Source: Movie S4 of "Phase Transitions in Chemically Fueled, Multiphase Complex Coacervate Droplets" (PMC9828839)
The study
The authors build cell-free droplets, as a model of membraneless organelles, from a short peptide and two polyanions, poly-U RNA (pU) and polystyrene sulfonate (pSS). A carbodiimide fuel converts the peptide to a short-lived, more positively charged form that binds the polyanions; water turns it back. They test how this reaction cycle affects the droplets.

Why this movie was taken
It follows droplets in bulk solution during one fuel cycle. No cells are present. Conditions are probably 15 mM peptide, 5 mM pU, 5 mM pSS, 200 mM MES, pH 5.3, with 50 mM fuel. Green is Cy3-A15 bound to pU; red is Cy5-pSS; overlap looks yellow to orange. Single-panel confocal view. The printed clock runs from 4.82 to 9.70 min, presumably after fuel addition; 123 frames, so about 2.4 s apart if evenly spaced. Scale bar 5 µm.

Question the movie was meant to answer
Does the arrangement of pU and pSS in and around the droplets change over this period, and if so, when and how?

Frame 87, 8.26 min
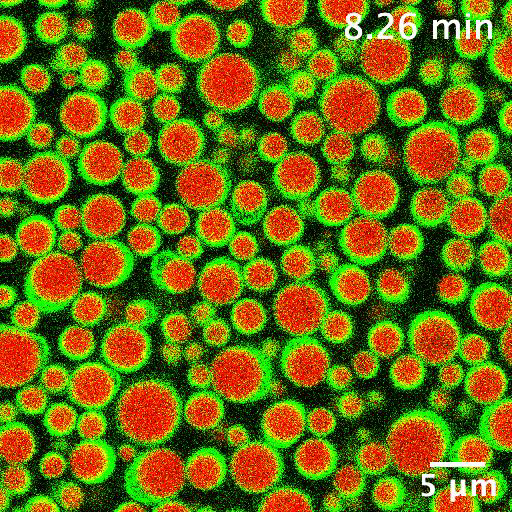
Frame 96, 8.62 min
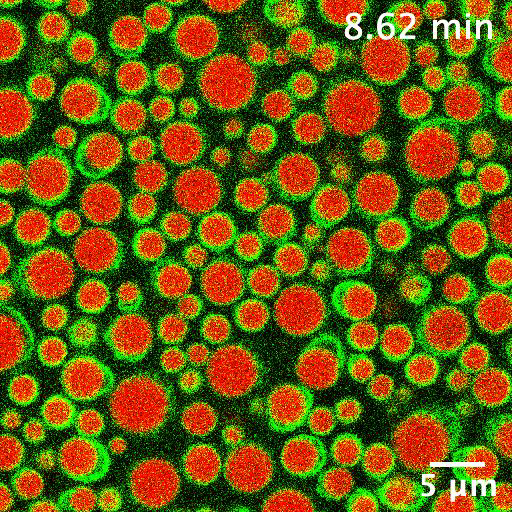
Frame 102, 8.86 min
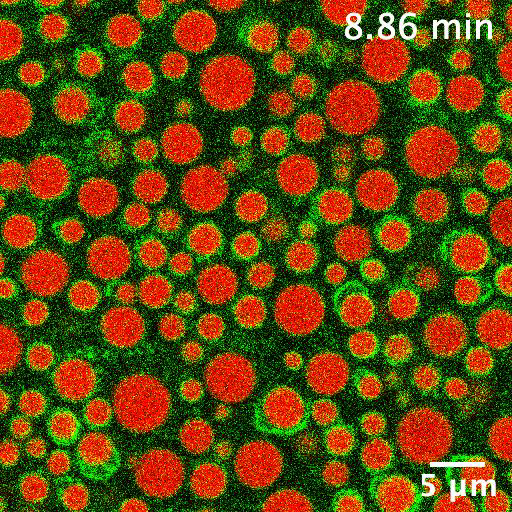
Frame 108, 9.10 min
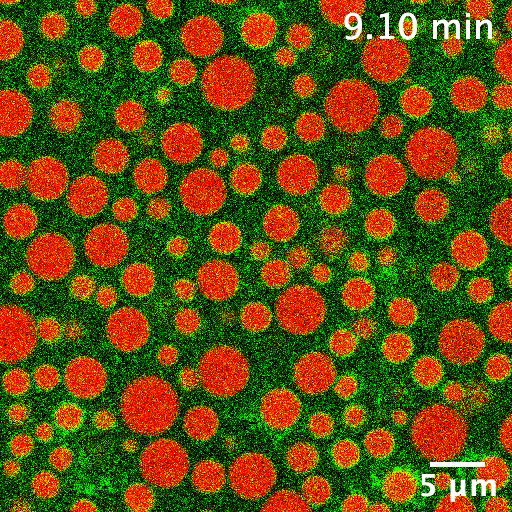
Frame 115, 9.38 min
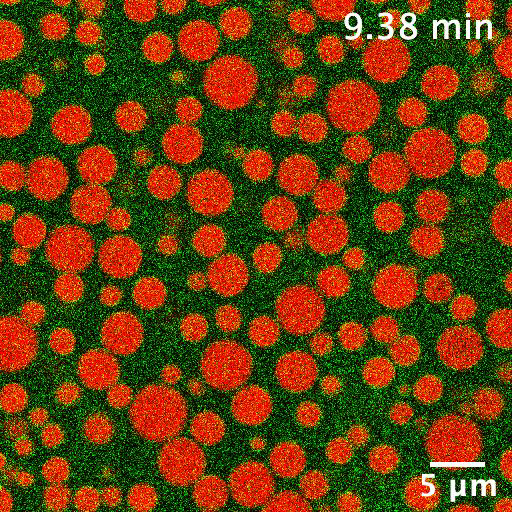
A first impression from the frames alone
The pU shell separates from the pSS core as a thin arch with a dark gap beneath. Seen: several crescents swell, then dim between core and outer edge, leaving a thin curved pU rim before it breaks or blurs away. In a few droplets at 8.70-8.86 min the core still has its own weak pU border, so two pU layers seem to flank a pU-poor gap. Known: vacuoles occur in deactivating peptide-pU droplets (PMC7560875). Inference: here the cavity is one-sided and lies against a second condensed phase, so the core surface may nucleate or pin it. The rim may be a peptide-enriched skin that slows pU escape. A peeling, transiently film-like RNA layer is more specific than simple shrinkage or a vacuole within one phase.

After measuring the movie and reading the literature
RNA shells hollow out before leaving their droplets
As fuel runs low, the thick side of some droplets' RNA shell swells and becomes hollow under a thin outer arch; the paper already reports the swelling, detachment and break-up, and only about half of the hollowed droplets show clear RNA left on the core beneath the gap.

The tests that would settle the cause cannot be run: there is one optical plane, no peptide channel and no solution dye.

The droplets have a pSS core and a pU shell, usually thicker on one side. The first reader saw the thick side swell and become a thin arch over a dark gap. That is real. Arches appear in the green channel at about frames 92-102. A strict count finds holes beside 0-3 of 87-137 cores in sampled frames up to 88, and beside 8-15 of 126-139 in frames 91-102. Early frames degraded to the late noise and brightness give 0-1. With holes found on half of the pixels and measured on the other half, the arch is brighter than the gap in 29 of 29 tracks seen in at least two frames. Frames 103-105 are excluded: green drops out, then jumps.

The 'two pU layers' are less certain. A rim at the core edge brighter than the gap is resolved in 14 of 29 repeated tracks, and in 22 of 56 counting single-frame ones; it is significantly darker in 0 and 1. Late cores keep a weak green edge of about 15 grey levels, so small rims count for little. The droplet that looked clearest by eye failed when pooled (z 1.7), while two other named droplets passed, one of them with a small contrast.

A cavity opening in the swelling pU phase is the best guess, at about 0.5; peeling from the core, as the authors word it, is close behind, and different droplets may do either. Osmotic water uptake is inferred. Core nucleation or pinning and a peptide-rich skin are untested. The five other movies opened lack this stage or are too slow.

Most of this is published. The source text reports swelling, detachment and fragments, explains them by growing negative charge, and pictures the arches in Figure 2g. The same group's pU-only droplets form vacuoles, swell, gather RNA at the edge and fragment; later papers report liquid shells that expel their interior and pU shells shed from pSS cores. What I did not find stated is that, in some droplets, pU seems to remain on the core beneath the gap. That is a small refinement, seen in about half of the repeated tracks and open to blur.

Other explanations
1. Detachment of the pU phase from the pSS core, as the paper words it: about 0.35. For: authors' description, their Figure 2g, and no resolved core-side rim in 15 of 29 repeated tracks. Against: a resolved rim in 14 of 29, and none with the rim significantly darker than the gap. Both routes may occur in different droplets.
2. Overlapping neighbours or out-of-focus rims: about 0.07. For: crowded field; a loose radial count flagged neighbours in many frames. Against: named arches grow from their own crescent with no second core; strict count near zero before frame 88.
3. Noise, bleaching or display scaling: about 0.03. Against: degraded-image control 0-1, and held-out pixels.
4. Gap still full of pU lacking its Cy3-A15 probe: about 0.05. The paper argues that A15 stays mostly hybridised, but not in this gap.

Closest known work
PMC9828839 (opened; source, nearest): same swelling, detachment, fragments and pictured arches. Left as new: only that some gaps seem to lie inside the pU layer. PMC7560875 (opened at matched passages): deactivating peptide-pU droplets form vacuoles, swell, hold RNA at the periphery behind a diffusion barrier and fragment; no core. PMC10582082 (opened at matched passages): fuel-driven peptide droplets become liquid shells and expel the vacuole interior when the wall is too thin; no core. PMC9400878 (opened at matched passages): vacuoles then decay and division in microfluidics; no core. PMC13485242 (opened at matched passages): pSS-core/pU-shell droplets of another peptide shed the pU shell after 7 min; no gap geometry in the passages read.

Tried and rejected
Radial-profile count: neighbours flagged at all times. First hole count: too permissive; replaced by a check. Automatic arch angle: jumped to neighbours; fixed wedges used. My first claim that the split generally lies within the pU layer, based on three chosen droplets, was narrowed: held-out pixels support it in 14 of 29 repeated tracks and not, when pooled, in the droplet I had called clearest. Whether large droplets hollow earlier was not tested.

